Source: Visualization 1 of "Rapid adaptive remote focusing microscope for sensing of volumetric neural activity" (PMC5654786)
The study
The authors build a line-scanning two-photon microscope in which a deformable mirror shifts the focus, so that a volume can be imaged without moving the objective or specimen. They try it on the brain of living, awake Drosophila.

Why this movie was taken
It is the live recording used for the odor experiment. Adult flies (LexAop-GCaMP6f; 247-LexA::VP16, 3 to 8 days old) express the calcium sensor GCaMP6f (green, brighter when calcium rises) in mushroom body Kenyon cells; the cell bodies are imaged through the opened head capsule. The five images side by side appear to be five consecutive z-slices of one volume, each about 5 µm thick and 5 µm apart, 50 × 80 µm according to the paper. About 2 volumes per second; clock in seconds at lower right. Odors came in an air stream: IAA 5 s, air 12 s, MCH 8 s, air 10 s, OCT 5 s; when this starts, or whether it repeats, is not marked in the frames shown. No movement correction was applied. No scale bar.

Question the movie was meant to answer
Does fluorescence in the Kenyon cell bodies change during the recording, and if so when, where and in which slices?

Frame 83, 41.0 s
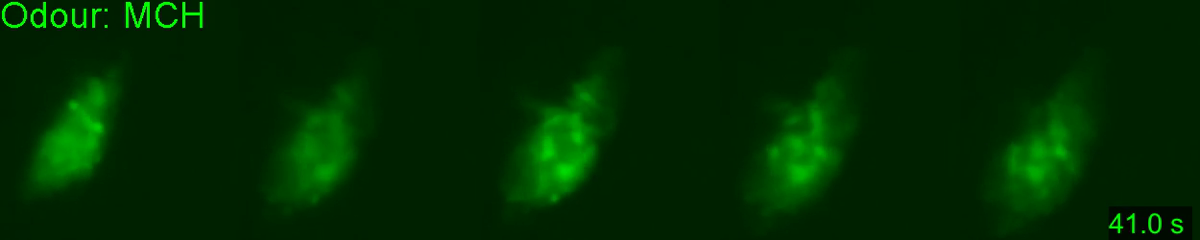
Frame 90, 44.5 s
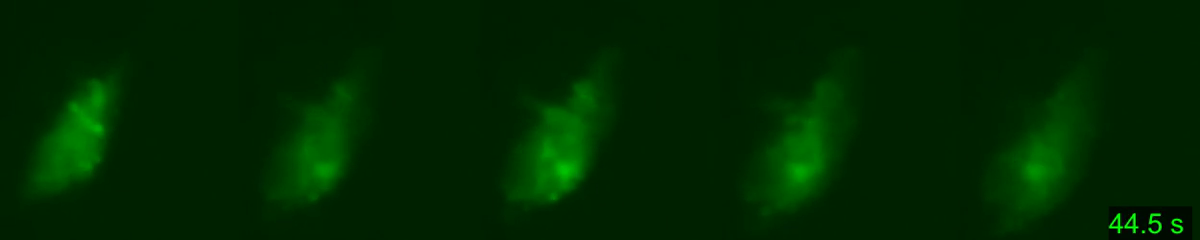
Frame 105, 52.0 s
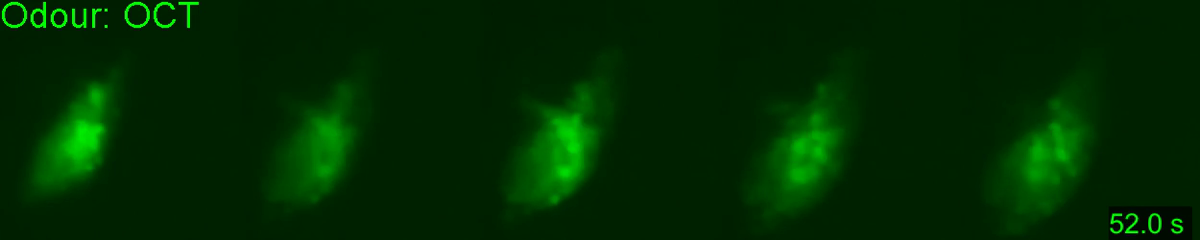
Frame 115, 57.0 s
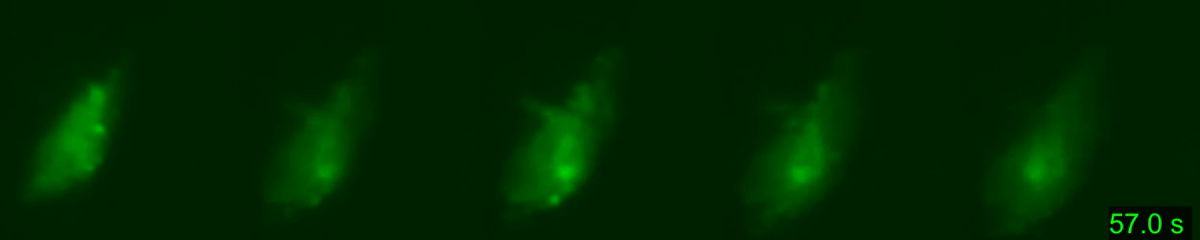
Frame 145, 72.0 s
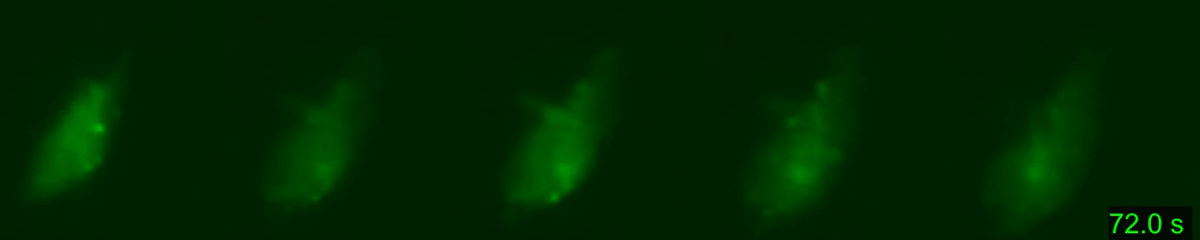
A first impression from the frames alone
MCH-selective line-like signal that builds late, outlasts its neighbours and fades unevenly along its length. Seen: the bar is absent or barely hinted at 36.5 s, when the slice is already responding. It is strong at 40-41 s and again at 96.5-100 s, and never clear during IAA or during the first OCT plateau. After both MCH pulses the end opposite the edge spot fades first (bright at 43.0 s, weak by 46.5 s; present at 102.0 s, gone by 103.5 s), while the shaft near the edge spot remains at 50.0 and 106.5 s. Inference: one neuron, or a few adjoining cells with a neurite, may be recruited late by MCH and hold calcium, with soma and neurite clearing at different speeds. A focus change repeating with MCH is the main alternative, but it would have to recur at the same phase of both pulses and dim one end before the other. An MCH-specific calcium trace in an identifiable process would be an unusual readout for this preparation.

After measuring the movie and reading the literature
One odor slowly lights a cell and thread
In one fly, the odor MCH slowly brightens a cell-sized spot, usually with a thin line attached, that fades over several seconds, while two other odors do not brighten the spot; this is most likely one or a few memory-centre neurons, not a focus change.

What could not be tested comes first: one fly, fixed odor order, no second marker, two volumes per second and about 6 µm axial blur. Cell identity and mechanism are therefore inferred.

Kenyon cells each answer few odors. Here one small structure brightens with MCH and not with the other two odors. A round spot at one rim of the first slice lights together with a thin straight shaft reaching the always-bright spot at the opposite rim. It looks like a cell body with a fiber.

The spot responds in 2 of 2 labelled MCH pulses and 0 of 4 others; contrast 42-46 against 3-9. The main movie is cut from Visualization 2. In five further cycles there, the spot rises in the middle slot, inferred to be MCH, in 5 of 5, and stays near baseline in the slots before and after. The complete bar is matched in 3 of these 5. The shaft's own selectivity cannot be read during IAA and OCT, when bright cells surround it.

The rise is slow: half-maximum at 1.5-2 s, the cluster 0.5 s. It is not unique, since 5% of strong responders in slice 3 are slower. About 20% of the spot's rise remains 5-6 s after MCH, against 2% for the cluster, but 23% of responding pixels in its slice last longer, and a cruder measure puts the first tail only just above the earliest baseline.

The claim of uneven fading is not established. Shaft next to the spot decays more slowly in 2 of 2 pulses, but half-decay order agrees in 1 of 2, the other shaft bins disagree, and the spot has not vanished when reported gone.

A focus change is unlikely to cause the rise: movements outside MCH do not reveal the spot, and it returns in the same slot in slice 3 before a refocusing and slice 1 after it. Tail frames do match pre-odor frames slightly less well than other air frames do, so a small shift in the tail remains possible. Several aligned cells remain a fair rival to one cell with its neurite.

Fig. 6f marks an MCH-group spot at this place and component 3 shows its tuning; the paper mentions neither shaft nor timing. Prolonged odor-specific calcium in Kenyon somata is published (PMC5960692). This is a neat, repeatable case of a known behaviour. A neurite outlasting its own soma would be new, but the evidence is thin.

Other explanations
1) Focus or movement locked to MCH, about 5% as the cause of the main rise. Against it: at the movement events (5, 10, 16, 18, 73-75 s) the tip stays at 14.4 or below against 32-36 means in MCH; at other focus settings it still appears only in the MCH slot. For it: with the bar masked, tail frames correlate slightly less with pre-MCH frames (slice means 0.91-0.95) than later air frames do (0.92-0.98), about as little as the movement frames (0.90-0.96), so a small shift in the weak tail is not excluded; the movement frames show no bar.
2) Several MCH cells that line up, about 20%. For: blur, segments differ in timing, and 2 of 5 extra cycles show mainly the tip. Against: straight and continuous where seen.
3) Process of another labelled cell touching the tip cell, about 10%. For: different decays. Against: same odor and they meet.
4) Longer pulse (8 s against 5 s): not sufficient. The tip reaches 36 at 2.5 s and about 50 at 5 s of MCH, while IAA/OCT stay at or below 15 for 5 s.
5) Fixed order (MCH always second): not testable, so "MCH-specific" could be "second-odor-specific".
6) Shaft unmasked by dimming neighbours: not sufficient; absent in air and after IAA/OCT.

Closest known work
PMC5960692 (opened; Lüdke et al. 2018), the nearest: GCaMP in Drosophila Kenyon somata and dendrites, MCH among the odors; odor-specific, reproducible calcium outlasting the odor, with a larger share of prolonged responses in somata than dendrites. Same: odor-specific, repeatable calcium outlasting the odor. Differs: dendrites measured as a summed population; in the passages read, no soma is followed with its own neurite. Left as new: only a visible spot-and-shaft unit, and a possible slower decay in the shaft, which is not established.
PMC8612741 (passages): MCH responses and spike delays of alpha-beta core Kenyon cells, by voltage under changing intensity; a possible, untested cause of late recruitment.
PMC5947940 (listing only, not opened): Kenyon cells integrate odor input to threshold.
PMC5654786 (source, opened): MCH component with a spot at the tip.

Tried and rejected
Whole-panel alignment was biased by changing activity; replaced by edge-spot tracking and checked with a free search. Spread from soma into neurite: tip reaches half-rise before the near shaft (1.5-2 s against 3-4 s), but shaft rise fits are too wide (2.2 [0.9-6.9], 11.8 [3.9-30] s); not claimed. The 17:24 and 18:24 sightings in Visualization 2 were dropped as duplicates of the main movie. Earlier depths of Visualization 2 are uninformative. The bar template is partly driven by the edge spot: baseline mean 0.74, and 1 main-movie frame outside MCH and its tail (frame 128) reaches 0.80, none 0.85; some Visualization 2 matches are only 0.81-0.83, so the tip measure was added. One script failed on an argument and was rerun.

